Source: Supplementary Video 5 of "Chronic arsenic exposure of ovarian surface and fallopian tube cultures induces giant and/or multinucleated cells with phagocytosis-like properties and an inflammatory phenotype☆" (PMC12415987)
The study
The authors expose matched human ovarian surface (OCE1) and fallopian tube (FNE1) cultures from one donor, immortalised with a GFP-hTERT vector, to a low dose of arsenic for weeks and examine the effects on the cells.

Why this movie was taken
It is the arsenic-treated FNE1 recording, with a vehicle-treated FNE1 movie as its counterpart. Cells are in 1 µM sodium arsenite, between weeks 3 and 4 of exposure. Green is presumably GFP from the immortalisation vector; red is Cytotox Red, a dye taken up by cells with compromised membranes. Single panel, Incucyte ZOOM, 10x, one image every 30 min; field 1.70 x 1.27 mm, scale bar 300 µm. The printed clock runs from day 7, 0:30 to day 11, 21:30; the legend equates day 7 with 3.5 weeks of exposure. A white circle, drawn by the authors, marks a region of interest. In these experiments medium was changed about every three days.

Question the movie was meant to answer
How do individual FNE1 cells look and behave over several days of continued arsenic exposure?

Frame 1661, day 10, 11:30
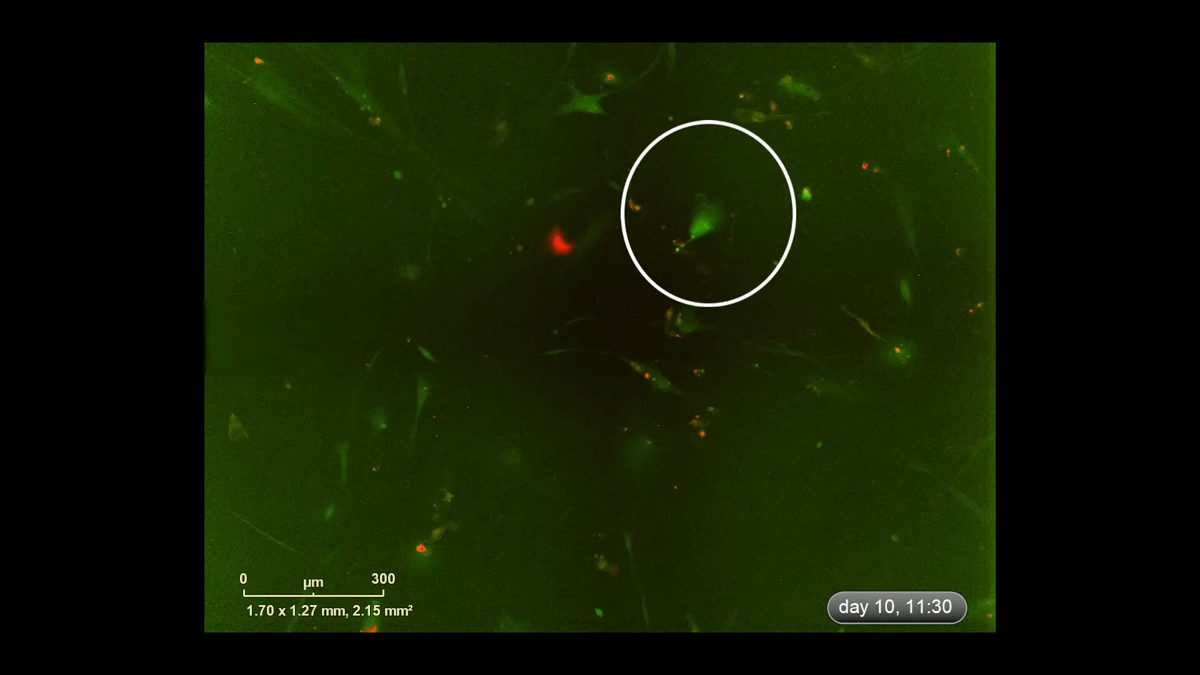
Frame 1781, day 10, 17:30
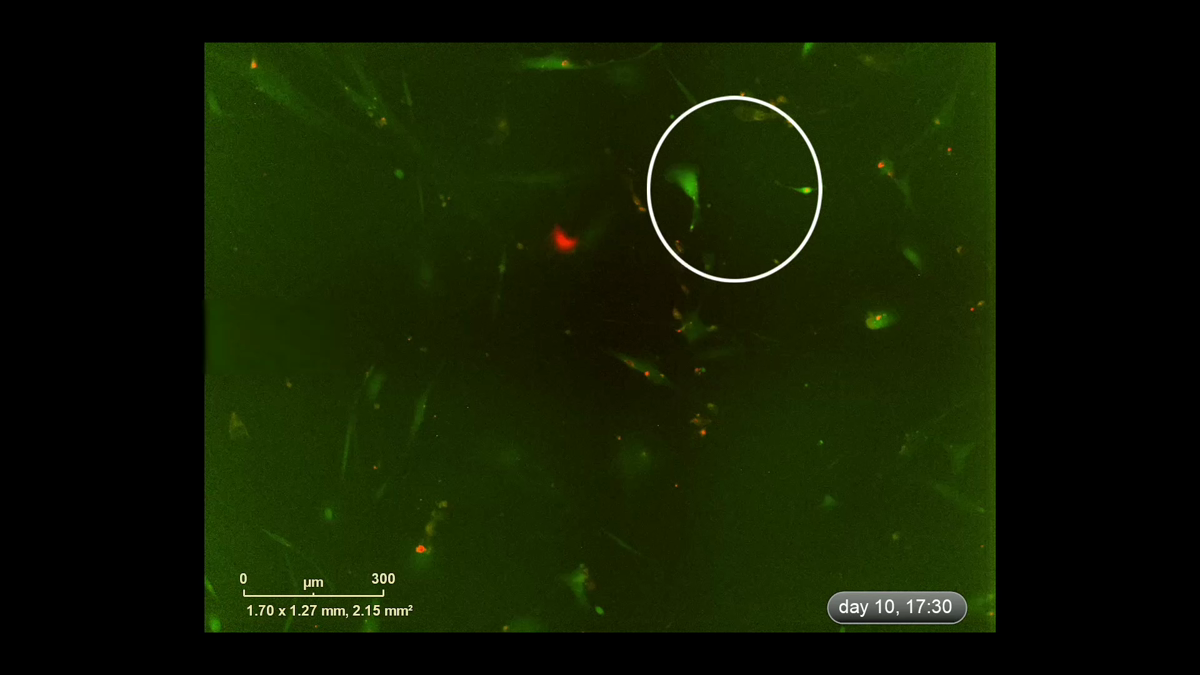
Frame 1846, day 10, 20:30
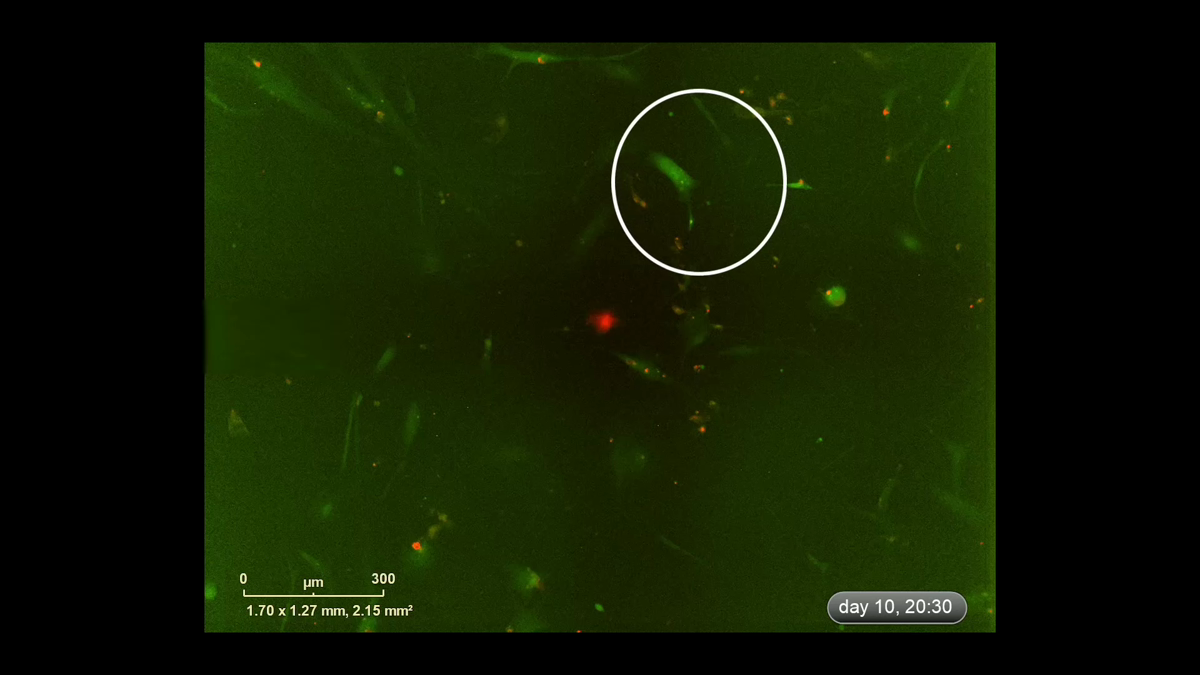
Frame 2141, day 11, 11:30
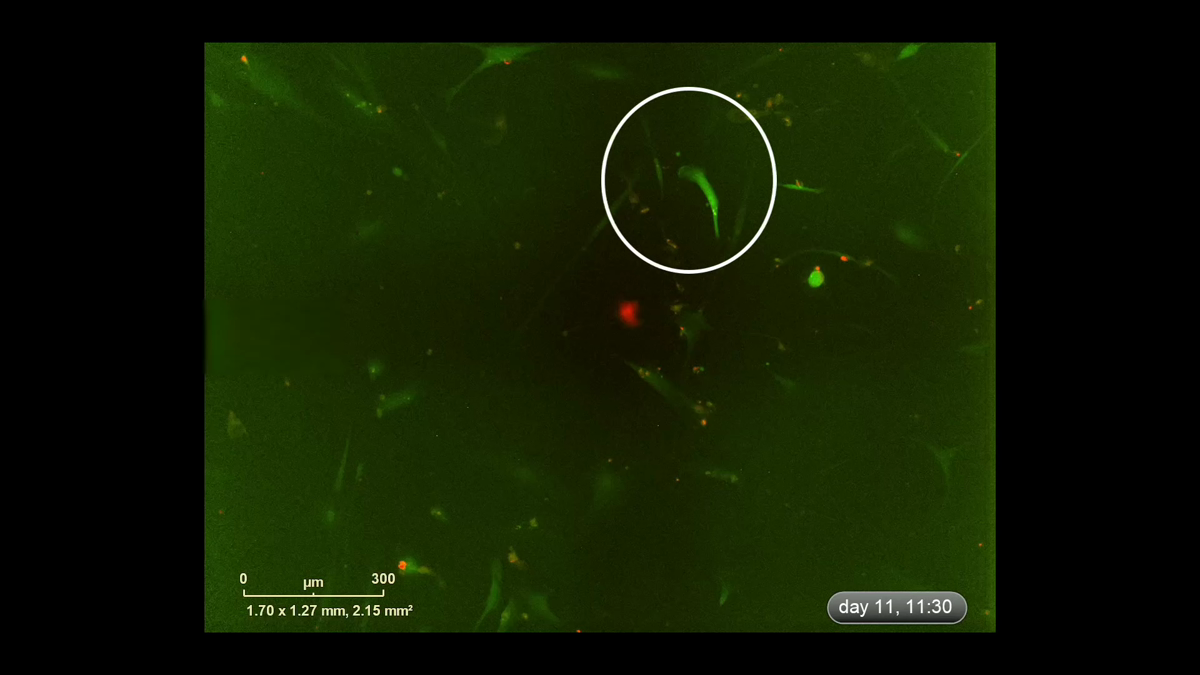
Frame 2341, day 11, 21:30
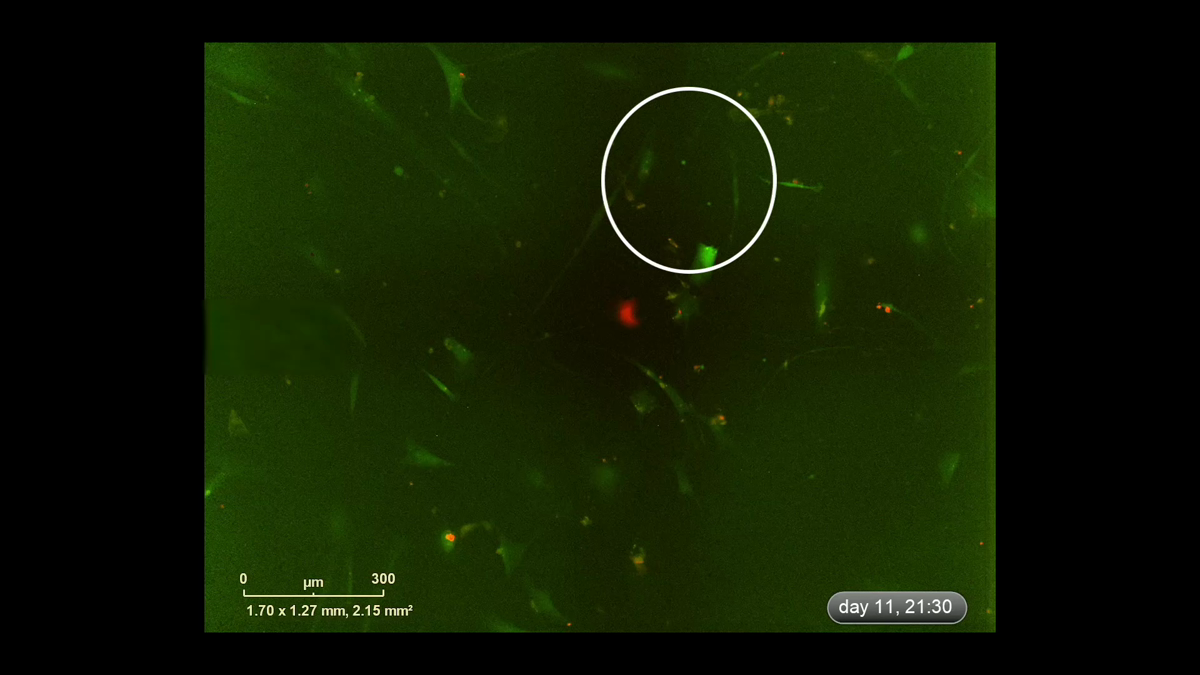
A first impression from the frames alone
Two cells become one mass, which stays round for more than half a day, then re-spreads alive. Seen: a spindle with diffuse Cytotox signal shortens, a GFP-positive cell moves onto it, and the pair forms a crescent and then an oval (day 10, 16:00-17:30). The mass travels as a unit, is round from about 20:30 until about day 11, 12:30, then fans out with high GFP and no resolved daughters. Known: normal mitotic rounding is much shorter, and in this field it lasted about an hour. Inference: cell-in-cell engulfment, entosis-like invasion, fusion or mitotic arrest with slippage would each fit. Fusion or slippage would offer a route to large, possibly polyploid survivors like the circled cell. The weak Cytotox signal beforehand suggests a partly leaky partner rather than a finished corpse.

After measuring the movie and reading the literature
Two cells ball up together without visibly mixing
In one event in an arsenic-treated fallopian-tube culture, a debris-carrying cell joins a faintly dye-stained spindle cell, the pair stays a ball for about 15 hours, and when it flattens a dye-stained compact part is still visible, which fits one cell swallowing or clasping another better than fusion.

What is untested comes first: these 10x widefield images cannot show whether the partner is inside, whether it is alive or how many nuclei there are, and nothing here tests the role of arsenic. It is one event.

The event itself is real. For more than three days a thin, orange, immobile spindle lies right of mid-field, with a GFP-positive neighbour beside it for most of that time. On day 10 the spindle shortens within about 3.5 hours to a ball with a trailing tail, the GFP cell moves onto it, and from frame 1755 they form one object. The mass stays near-round from about 20:30 on day 10 to about noon on day 11, roughly 15.5 hours; of 28 tracks of this size class in the movie it is the only long one. Then it flattens. The first reader's timing is right.

The two parts do not fully blend. Subtracting the red expected from GFP leaves a red excess that is off-centre at 18 of 18 sampled times. On re-spreading, a dim green sheet appears with a compact red-excess body, seen at 8 of 8 samples. Its size and colour overlap only loosely with the partner before joining: 57-135 px against 141, ratio 2.55-3.60 against 2.30. Against my reading, the red excess falls from about 3.6k to 1.3-2.9k and green under it rises, so some loss, overlap or mixing is possible. Complete fusion or a single cell in mitotic arrest is still the poorer fit, because two objects go in and two compartments are visible at the end.

The partner's green rises 3.3-fold as it rounds, but two ordinary rounding cells rise 2-3-fold and 1.6-fold, so no hidden third cell is required. It may have been leaky rather than finished, as the first reader guessed; a corpse pulled in is equally open. One bead on the mass was carried off by a passing cell, so that debris was on the surface or was released.

No full repeat was found in 3 other movies, vehicle FNE1 included; tracking there is weak because cells are crowded. The paper reports engulfment of apoptotic remnants generally, but no passage or figure I read describes this. The nearest known work is adherent entosis, where the outer cell goes flat, round, flat, and 4 of 13 inner cells left. I put uptake or clasping at about 60%, clumping 25%, fusion 8%. It is a new case of a known kind, and only the setting would be new.

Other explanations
(a) Temporary clumping of two rounded cells, no internalisation: about 25%. For: the body goes from compact to elongated (2245 to 2265-2325), as a live cell would; the spindle brightens on rounding as ordinary cells do. Against: at the end it lies within the spread cell's outline, and the visiting cell could stretch a passive body.
(b) Fusion: about 8%. For: red excess falls and green under it rises. Against: a distinct red-excess part remains at every sampled time; a bound or autofluorescent signal might stay unmixed after fusion.
(c) Mitotic arrest with slippage as the main cause: about 4%. Against: two objects go in and two compartments are seen at the end. Mitosis in the host at the same time cannot be excluded without a DNA label.
(d) A hidden third GFP cell adding green: about 10%, as an add-on. The 3.3x rise is only a little above the 2-3x of an ordinary rounding cell.
(e) Splicing, focus or drift artefact: under 2%. Fixed debris stays in place; repeated images are display holds.

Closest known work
PMC5624876 (opened, passages read): nearest. Entosis in adherent tumour cells; outer cell flat, then rounded, then flat with inner debris visible; inner cell exited in 4 of 13; stages about 1, 7, 3, 3 and >24 h. Same: shape cycle and persistent inner body. Differs: tumour lines, no arsenic, live inner cell with a resolved vacuole. Left as new: only the setting (arsenic-exposed non-tumour fallopian-tube cells), and only if uptake is proven.
PMC9632905 (opened): senescent MCF7 predators engulf whole neighbours; predator rounds and detaches. Differs: drug, tumour line, internalisation proven by pHrodo.
PMC3312890 (opened): astrocytes gather whole dead cells and store them undegraded. Differs: cell type; no rounding in the passages read.
PMC5505699 (opened): mitosis-driven entosis in adherent cells; host division can fail.
PMC12415987 (source, opened): engulfment of remnants only.
PMC10907354, PMC10669708: search abstracts only.

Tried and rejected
Hidden third cell as needed for the green rise: weakened by the rounding controls, 2 cells. Two-colour mixing as proof of fusion: full mixing not seen, partial mixing not excluded. Long rounding as a general feature: 0 of 21 tracks in vehicle, 1 of 28 here (this event), but linking is weak in the dense control. Video 3 ball as a true repeat: not accepted, possibly a division. A check returned nothing and was rerun as 21 and 22. The red/green factor (0.28; measured 0.25-0.31) is approximate and display scaling unknown, so sums are relative.

